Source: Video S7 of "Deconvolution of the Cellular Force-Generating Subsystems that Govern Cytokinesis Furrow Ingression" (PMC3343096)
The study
The authors build a computational mechanical model of a dividing cell of the social amoeba Dictyostelium discoideum, and compare simulated cell shapes and furrow diameters over time with those of real cells, both wild type and lacking myosin II.

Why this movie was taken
It is the experimental record of a wild-type cell, for comparison with simulations. It is a single-panel, grey-scale transmitted-light movie; the methods describe time-lapse DIC with a 40x (N.A. 1.3) objective and 1.6x optovar. For furrow measurements, the "wild type" is a myosin II null strain rescued with GFP-myosin II and also carrying GFP-tubulin; that this exact strain is shown here is likely but not stated. No fluorescence is displayed. Cells are probably on an adhesive surface. Several cells are in the field, and no label marks the cell of interest. Frames are 2 s apart (307 frames, about 10 min if none are skipped). No clock or scale bar is visible in the two frames seen.

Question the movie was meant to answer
How does the shape of a wild-type cell, including its furrow region and poles, change over time during cytokinesis?

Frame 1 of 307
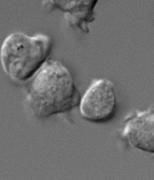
These are Dictyostelium amoebae, wall-less cells whose shape is set by a thin actin cortex under the membrane, cytoplasmic pressure and grip on the substrate. From other work, a cell entering mitosis withdraws its pseudopods and rounds up. After anaphase, the spindle helps direct myosin II and actin crosslinkers such as cortexillin to the equator, while Rac-driven actin assembly pushes out ruffles at the poles. Myosin pulls on the equatorial cortex, and as the furrow thins, cortical tension itself helps squeeze cytoplasm from the bridge toward the daughters. Attached cells lacking myosin II can still divide, partly by polar traction, so the wild-type shape sequence shows what a model with myosin must reproduce.

No cell has a furrow yet. The compact ovoid cell has a smooth, steep edge and evenly granular cytoplasm, as expected of a rounded cell with little protrusion, so it could be in mitosis. Its larger neighbour is broad and granular, with thin lamellae at its margin, and is probably spread on the substrate; it remains a candidate too. The cell beyond that one bulges at one side and holds vacuole-like compartments, more like interphase. DIC shows neither spindle nor myosin, so mitotic stage remains a guess until a cell elongates.

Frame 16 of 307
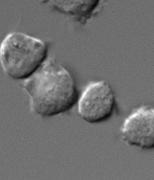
The large cell is pulling in its thin margins and rounding up. The lamella facing the ovoid cell and the thin sheet along its lower edge shrink over about 30 s, leaving a smoother, steeper border, while a small pointed protrusion persists on the opposite flank. Probably actin assembly at those edges has stopped and cortical tension, which myosin II helps generate, is drawing the membrane back into the body. That fits rounding before division and makes this cell a stronger candidate, but ordinary pseudopod retraction would look the same.

The ovoid cell keeps its size and shows no elongation. It ruffles at its upper end and puts out a thin projection on its far side, so its cortex is less quiet than I suggested. The vacuolated neighbour smooths out the notch beside its bulge while its internal compartments keep changing, as in an active interphase cell. No cell has a furrow yet.

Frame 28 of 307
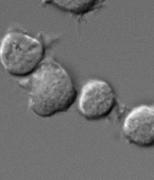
Actin assembly and cortical tension are working in different parts of the same cells. The ovoid cell steadily lengthens its thin projection into a small, frilly sheet reaching toward the neighbour at the field's edge, yet its body does not follow. Instead its pointed upper end rounds off and the outline becomes nearly circular. Branched actin, probably Arp2/3-driven, would push out such a sheet, while tension in the rest of the cortex keeps the body compact. The neighbour it reaches toward loses its ragged upper margin and also rounds, and the vacuolated cell becomes rounder while sending a thin spike from its upper flank.

The large cell does not keep rounding as I suggested: its pointed flank protrusion flattens into a small lobe and a shallow step appears in its lower border. That step is one-sided, without elongation or a matching indentation opposite, so it is more likely local protrusion or retraction than a furrow. Rounding in several cells at once makes roundness a weak sign of mitosis, and the dividing cell is still unidentified.

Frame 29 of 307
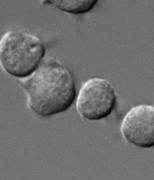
The cells probably changed little in these 2 s; the focal plane seems to have moved up from the substrate, because every cell's thin projections blur at once while the body outlines stay crisp. The ovoid cell's frilly sheet and the vacuolated cell's spike have therefore not necessarily retracted; their faint shadows remain, as expected of thin actin-rich protrusions lying close to the surface.

This reveals the cells' height. The ovoid cell and its neighbour at the field's edge are slightly wider in this plane, so they probably bulge over narrower footprints, as tension and cytoplasmic pressure would produce in weakly spread cells. The large cell gains little width, consistent with its being flatter and more adherent. Its lower step smooths and a concavity shows on its opposite flank, below the small lobe, but neither pairs into a furrow. The vacuolated cell's newly sharp compartment may simply have come into focus. No cell is elongating yet.

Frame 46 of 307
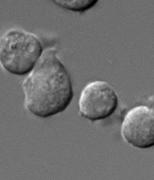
The large cell is now building a new front at the end beside the vacuolated cell. A small nub appears there within about 6 s, lengthens, and then widens at its base over the next 20–30 s, so the shoulder slopes in and the body becomes pear-shaped. The nub is smooth and nearly free of granules, as expected where a dense actin meshwork, probably Arp2/3-built, excludes organelles; granular cytoplasm still fills mainly the broad part behind it. The opposite end stays rounded and in place, so the cell stretches without yet crawling, while its flank lobe shrinks and the hollow below it shallows.

This one-ended extension looks more like a pseudopod than division, in which both poles would usually extend, and it weakens the earlier rounding interpretation. The ovoid cell becomes nearly circular, keeping small edge ruffles, which leaves it a plausible mitotic candidate. The vacuolated cell's compartments keep rearranging, perhaps partly by moving through focus. No furrow is visible.

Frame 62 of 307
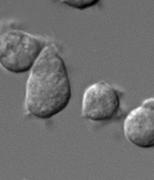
The large cell is becoming a longer, narrower and more symmetrical body, probably because cortical tension is pulling in its sides while its ends stay extended. The flank lobe and the hollow beneath it are gone within about 20 s, leaving a nearly straight side. The tip beside the vacuolated cell stays ragged but barely advances, and granules now fill more of the tapered region behind it. By the end, small thin projections also appear at the opposite, rounded end. Protrusion at both ends with smoothing sides fits early division elongation better than my one-ended pseudopod reading, though a polarised interphase cell with trailing fibres remains possible. It has no furrow.

The ovoid cell loses its circular outline as ruffles and a pointed corner form at several sites, which weakens it as a mitotic candidate. At the field's edge, a smooth dome enlarges against its neighbour; it could be a bleb, a broad pseudopod or another cell. The vacuolated cell extends a thin sheet toward the large cell's tip.

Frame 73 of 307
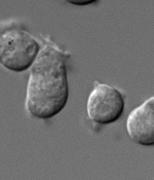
The large cell is broadening its narrow front into a second blunt end, so its pear shape is becoming closer to a cylinder. A thin spike first lengthens from the tip for about 10 s; then a ruffled sheet spreads sideways from its base along the shoulder facing away from the vacuolated cell, and granular cytoplasm fills the widened region behind it. Rac-driven actin assembly probably powers the sheet, while cortical tension slightly narrows the broad half. The far end keeps its small projections. This strengthens the case for elongation before division, though there is still no paired indentation, and a migrating cell could also widen its front this way.

The ovoid cell pulls in its corner, rounds up and shifts slightly toward the neighbour at the field's edge, leaving a small projection behind. A round compartment becomes visible inside, perhaps a nucleus or vacuole coming into focus. That neighbour's dome now merges smoothly with its body as the notch fills, which suggests a bleb or broad pseudopod rather than another cell.

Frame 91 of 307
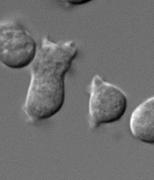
The large cell is probably starting cytokinesis: it is developing a shallow waist while both ends protrude. The indentation first becomes clear about 20 s in, on the flank facing the ovoid cell, and deepens as the upper lobe spreads outward; the opposite flank bends only slightly. The waist itself narrows by roughly a tenth, so the bulging lobe does not explain it all. Myosin II tension at the equator could pull the sides in while actin-driven ruffles spread the poles, here as two corners at the broad end and a frilly corner at the other. Because the indentation is lopsided, the base of a broad pseudopod remains an alternative.

The vacuolated cell withdraws its sheet and a gap opens between the two cells, so neighbour contact is unlikely to be shaping the waist.

The ovoid cell extends a spike for about 12 s, then shortens and broadens it. A nearly straight edge, probably taut cortex, now joins this corner to a lower one. Such corners make the ovoid cell an unlikely mitotic candidate.

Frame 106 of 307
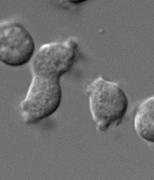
The large cell is now very probably in cytokinesis: its waist has become a two-sided furrow. The flank facing the ovoid cell deepens throughout, and about 15–20 s in a smaller notch appears on the opposite flank, at the same level. The waist narrows by roughly a fifth in 30 s, leaving two lobes of similar size. This weakens the pseudopod-base alternative and fits equatorial contraction, probably by myosin II. The deeper flank still leads, so the cell bends, perhaps because contraction or adhesion is uneven.

The poles become more specialised. At the upper end, one corner withdraws into a smooth dome while the other persists as a knob, so tension probably rounds that lobe as protrusion becomes confined. The far pole broadens its frilly corner into a ruffle, which may help anchor or pull that daughter outward. Granular cytoplasm still fills the wide bridge.

The ovoid cell broadens its spike into ruffles and puts out a knob and thin finger at its lower end, behaving like an interphase cell.

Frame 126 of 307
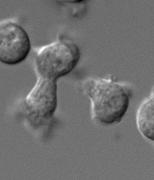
The dividing cell keeps tightening its furrow while both poles spread, so cytokinesis now looks almost certain. The waist loses roughly another quarter of its width in 40 s. Granules still occupy the bridge, so it is a shortening equatorial cortex, probably pulled by myosin II, rather than a thin tether.

The daughters diverge in shape. The lower one loses its convex flank and becomes a wedge with nearly straight sides, while thin sheets fan out around its pole from about 15–20 s. Actin-driven spreading and adhesion there probably stretch this half; faint granular streaks near its taut flank hint at alignment, but DIC cannot show whether microtubules are involved. The upper daughter stays rounder, absorbs its knob into a smooth crescent, and grows a spike and a thin corner toward the vacuolated cell. Polar traction may therefore assist contraction, and this wild-type movie cannot separate the two.

The ovoid cell draws its lower knob into a point, retracts it and ruffles at its opposite end, like an interphase cell repolarising.

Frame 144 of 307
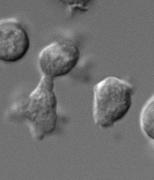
The furrow is closing faster relative to its width: the bridge loses about a third of its width in 36 s, most quickly in the last 10–15 s, and becomes a short neck against the upper daughter. Shoulders now mark where the lower daughter begins, and the neck looks less granular, so cytoplasm is probably being squeezed out of it. Equatorial myosin II probably still contributes, while cortical tension gains leverage as the neck thins, but shape alone cannot separate them.

The upper daughter withdraws its spike and the corner facing the vacuolated cell within about 20 s and becomes nearly spherical, though faint out-of-focus sheets persist around its pole. The lower daughter advances a smooth, granule-poor sheet at its pole that narrows to a point, and granular cytoplasm follows into it. Its flank sheets also spread, so actin-driven traction there is probably still pulling the daughters apart.

The ovoid cell fills in its concave flank, merges its upper ruffles into a smooth crescent and protrudes below, still behaving like an interphase cell.

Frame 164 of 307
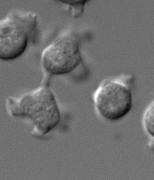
The dividing cell has reduced its furrow to a slender intercellular bridge, losing about a third of the width it had 40 s ago. Most of that thinning comes in the first 16 s; the width then holds nearly constant for about 12 s before thinning resumes, without severing. The bridge hardly lengthens, so cortical tension, probably with remaining myosin II, is likely squeezing its cytoplasm into the daughters. In other studies, actin crosslinkers and resistance to fluid flow slow late thinning, which could explain the pause.

The lower daughter rounds its tapered shoulder into a broad body. Its pole tip shortens into a frilly stub, while a flank sheet becomes a lobe that granular cytoplasm enters. Protrusion has thus turned sideways, which weakens my claim that polar traction is still pulling the daughters apart. The upper daughter lengthens away from the bridge and spreads sheets, including a corner facing the ovoid cell.

The ovoid cell retracts its lower point and becomes nearly spherical within about 25 s, keeping a thin upper sheet. The vacuolated cell spreads a ruffle toward the upper daughter.

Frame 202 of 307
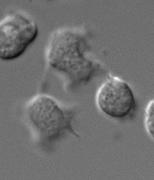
The daughters have drawn their bridge into a thread nearly twice its former length, but DIC does not show a clear break. In the first 40 s both daughters draw back from it, the lower by rounding its shoulder and the upper by a slightly smaller retreat of its bridge-side edge; in the last 20 s the upper daughter does most of the retreating. Cortical tension rounding both cells could explain the first phase and traction by the spreading upper daughter the second, so traction matters more than my last note allowed. A swelling becomes distinct near the lower daughter, probably cytoplasm trapped as the rest drains.

The upper daughter spreads first at its far pole, then sends a granule-filled lobe and a thin process toward the ovoid cell, possibly touching it. The lower daughter absorbs its flank lobe within about 25 s, ruffles again on that side, then protrudes at its pole and extends a spike from its opposite flank. Both probably flatten and resume interphase-like motility before abscission.

The ovoid cell stays round, while the vacuolated cell sharpens its front, then rounds it.

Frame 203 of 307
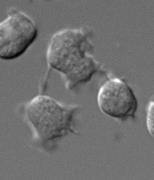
The cells probably changed little in these 2 s; the focal plane seems to have moved back toward the substrate, because the daughters' margins, their bridge and the other cells' basal projections sharpen together.

The daughters are still joined: the bridge now reads as a narrow, nearly straight strand running from the upper daughter through the swelling to the lower one, so abscission has probably not happened. Its straightness suggests tension, and its sharpness in this plane suggests it lies low, as do the thin sheets around both daughters, which fits flattened, adherent cells. The lower daughter's spike fades at its tip, so it may rise off the surface.

The upper daughter's process now appears to reach the ovoid cell, although DIC cannot distinguish contact from overlap. The ovoid cell carries a thin fold and small projection at its base, so my "stays round" described mainly its upper body. The neighbour at the field's edge looks narrower here, again fitting a body overhanging a smaller footprint.

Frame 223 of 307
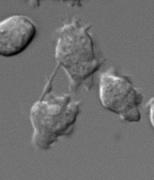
The daughters are still joined while they resume motility, and they are stretching the bridge rather than cutting it. The bridge lengthens by about 40% in 40 s and tilts as the upper daughter shifts its attached flank sideways and elongates away, so traction is now probably the main pull. Both segments beside the swelling lengthen and the swelling slims, suggesting that trapped cytoplasm is draining or spreading. A fine filament springs from the bridge near the swelling and disappears, perhaps a filopodium, hinting that its cortex can still build actin.

The upper daughter withdraws its process from the ovoid cell, so any contact was brief, and raises spikes at its far pole. The lower daughter pushes out a granule-poor polar lobe and cup-like ruffles on its bridge side; the smooth compartment appearing beside them could be a macropinosome or contractile vacuole.

The ovoid cell breaks symmetry, widening a basal projection into a lobe, while the vacuolated cell loses its frontal ruffle.

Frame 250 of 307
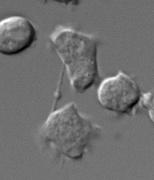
The daughters have settled into a more polarised, spread state, and their bridge is still uncut. It lengthens only about 15% in 54 s, much more slowly than before, and turns closer to the line between the cells. The swelling condenses into a compact bead as its flanking strands thin. This revises my draining idea: tension in a thin membrane-and-cortex tube may be gathering the remaining cytoplasm into a bead.

The upper daughter replaces its spikes with a broad sheet at its far pole, draws in its trailing processes and rounds that end, probably using actin assembly in front and myosin-driven contraction behind. A ring-like fold at the rear comes and goes, perhaps a macropinocytic cup. The lower daughter first absorbs its polar lobe and bridge-side ruffles, becoming compact within about 30 s, then spreads again in several directions, so it has no single front.

The ovoid cell absorbs its lobe and rounds, refuting lasting polarisation, while its edge neighbour protrudes toward it, possibly touching.

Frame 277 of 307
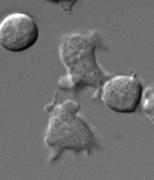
The daughters have reversed their pull and turned toward each other, so the bridge is probably losing tension. The upper daughter loses its far-pole sheet within about 35 s and protrudes from its former rear, so the polarity I described last time was temporary. One corner spreads toward the ovoid cell, leaving a concave, probably taut flank, while a smooth, granule-poor lobe swells out on the bridge side in 15–20 s and is already shrinking by the end. Its smooth, rounded outline and quick rise and fall favour a bleb, though an actin-driven pseudopod remains possible. The lower daughter also turns inward: its bridge-side corner becomes a rounded lobe, while its far edge hollows between trailing processes.

The bead settles against the lower daughter over about 30 s as that cell's margin advances along the strand. The upper part of the bridge is lost from view once the out-of-focus lobe spreads over it, so the visible strand halves without showing that the whole bridge has shortened that much. The exposed strand stays straight for most of this time and bends at the end. The covered junction cannot reveal whether abscission has occurred.

The ovoid cell stays round, with small projections where the upper daughter touches or overlaps it. The vacuolated cell extends, then withdraws, a thin sheet and rounds.

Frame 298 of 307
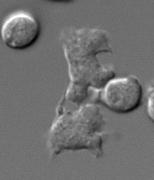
The daughters are flattening and moving back toward each other, and the bridge probably still joins them. As the upper daughter's smooth lobe withdraws, within about 12 s the strand is uncovered as a straight line running from the bead to the flank well above the lobe, so its hidden junction had been overlapped rather than cut. Only afterwards does its visible span fall by more than half, as the upper daughter re-advances beside it and brings the joining point closer; DIC still cannot prove that the cytoplasm is continuous.

Both daughters absorb their smooth bridge-side lobes within about 10–15 s, then re-advance there. The upper daughter pushes a granule-poor lobe inward, and granular cytoplasm follows, as expected of an actin-driven pseudopod. It also fans out at its far pole and extends a stub beside the ovoid cell, leaving a deep bay between them. The lower daughter widens, while a trailing corner grows a finger that thickens. Several fronts thus compete, with neither daughter settling on one direction.

The ovoid cell shortens its upper spike into a low cap. A thin fold now spans the gap to the upper daughter, suggesting contact, though overlap remains possible.

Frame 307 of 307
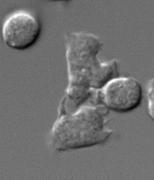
The daughters end the movie still probably joined, consolidating their competing fronts rather than pulling apart. The upper daughter draws in its far-pole fan and the thin corner over the bay within about 12 s, while its stub beside the ovoid cell swells into a granule-filled lobe and finally gains a thin sheet. Cortical contraction, probably with myosin II, could move cytoplasm from the shrinking pole into this actin-built front. Its bridge-side lobe also extends a smooth sheet that nearly meets or overlaps the lower daughter.

The lower daughter absorbs its trailing finger in about 10 s, and its hollow far edge straightens as a pointed side corner and fine spikes form. A small rounded ruffle appears near the ovoid cell.

The bridge remains a short, bowed strand, so it probably carries little tension. Its bead shrinks to a thickened foot against the lower daughter, perhaps draining into it, although a small focus shift makes its size uncertain. In other work, adherent wild-type cells cut the thread about 60 s after it forms, and detached cells never cut it and fuse again (PMC5735089); this thread has lasted roughly four minutes, and inward-moving daughters may no longer supply the pull that cutting needs. The movie therefore records furrowing and thinning clearly, but not definite abscission. The ovoid and vacuolated cells stay round.

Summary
A Dictyostelium cell divides by combining contraction at its equator, actin-driven protrusion and adhesion at its poles, and cortical tension that drains the narrowing bridge. Times assume 2 s per frame. The large cell first withdrew thin margins, then extended and became pear-shaped (0–122 s) and nearly cylindrical (by 144 s). A one-sided waist appeared by 180 s and became a two-sided furrow by 210 s, while the poles ruffled. The furrow closed to a slender bridge by 326 s, roughly a fifth to a quarter of the starting waist width; this took about 150–160 s, close to the 161 s average reported for adherent wild-type cells (PMC5735089). Myosin II probably drove early narrowing and tension helped later, but DIC shows no molecules. The daughters flattened, resumed changeable, interphase-like protrusion and stretched the bridge into a beaded thread (402–498 s). They then turned inward; the bead settled against the lower daughter and a lobe of the upper daughter hid the strand's upper end (about 516–560 s). Once uncovered, the strand was still straight and long; its visible span shortened sharply and it bowed only in the last 45 s or so. The bridge probably persisted to the end; abscission was never clear. The neighbours protruded and rounded repeatedly but did not furrow.

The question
The movie answers this clearly for outline shape, only partly for mechanism. The cell went from pear (frame 62) to near-cylinder (73), lopsided waist (91), two-sided furrow (106), short neck (144) and slender bridge (164). Relative narrowing was fastest around frames 138–150, paused at about 152–158, then resumed without severing. The poles stayed unequal: at frame 126 the upper daughter was rounded with small projections, while the lower was a wedge with spreading sheets; by 223 both were flattened and irregular. Absolute diameters need a scale, and focus shifts near frames 29, 203 and 305 limit outline measurements. Myosin's contribution needs the null-cell comparison: in the study's myosin II-null movie the dividing cell is flatter and draws out a long, gradually tapering bridge instead of this short neck between a rounded and a wedge-shaped daughter, but one cell of each kind cannot settle the cause.

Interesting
1. The thread outlasted expectation: it stayed uncut for roughly four minutes, against about 60 s from thread to cutting in adherent wild-type cells (PMC5735089). Its swelling condensed into a bead, then settled against the lower daughter and shrank to a thickened foot. The bead could be trapped cytoplasm gathered by tension; the same paper reports no midbody structure in Dictyostelium, so a classical midbody is less likely. The daughters' turn inward may have removed the traction that helps cutting. Observation: fairly sure; cause: unsure. Test with membrane, tubulin and soluble markers, and photobleach one daughter to test continuity.

2. The furrow began deeper on one flank, and the two poles spread differently. Uneven adhesion or myosin could bend the cell, so a symmetric model may miss something. Asymmetry: sure; cause: guess. Test with traction-force and adhesion imaging alongside GFP-myosin II, on surfaces of varied stickiness.

3. The ovoid and vacuolated neighbours ended round, and the vacuolated cell's large compartments were no longer evident in the focal plane shown, while the daughters stayed flat. They could be nearing mitosis, weakly adherent or stressed by imaging. Rounding: sure; meaning: low confidence. Test by following them longer with nuclear and GFP-tubulin markers, at different light doses.

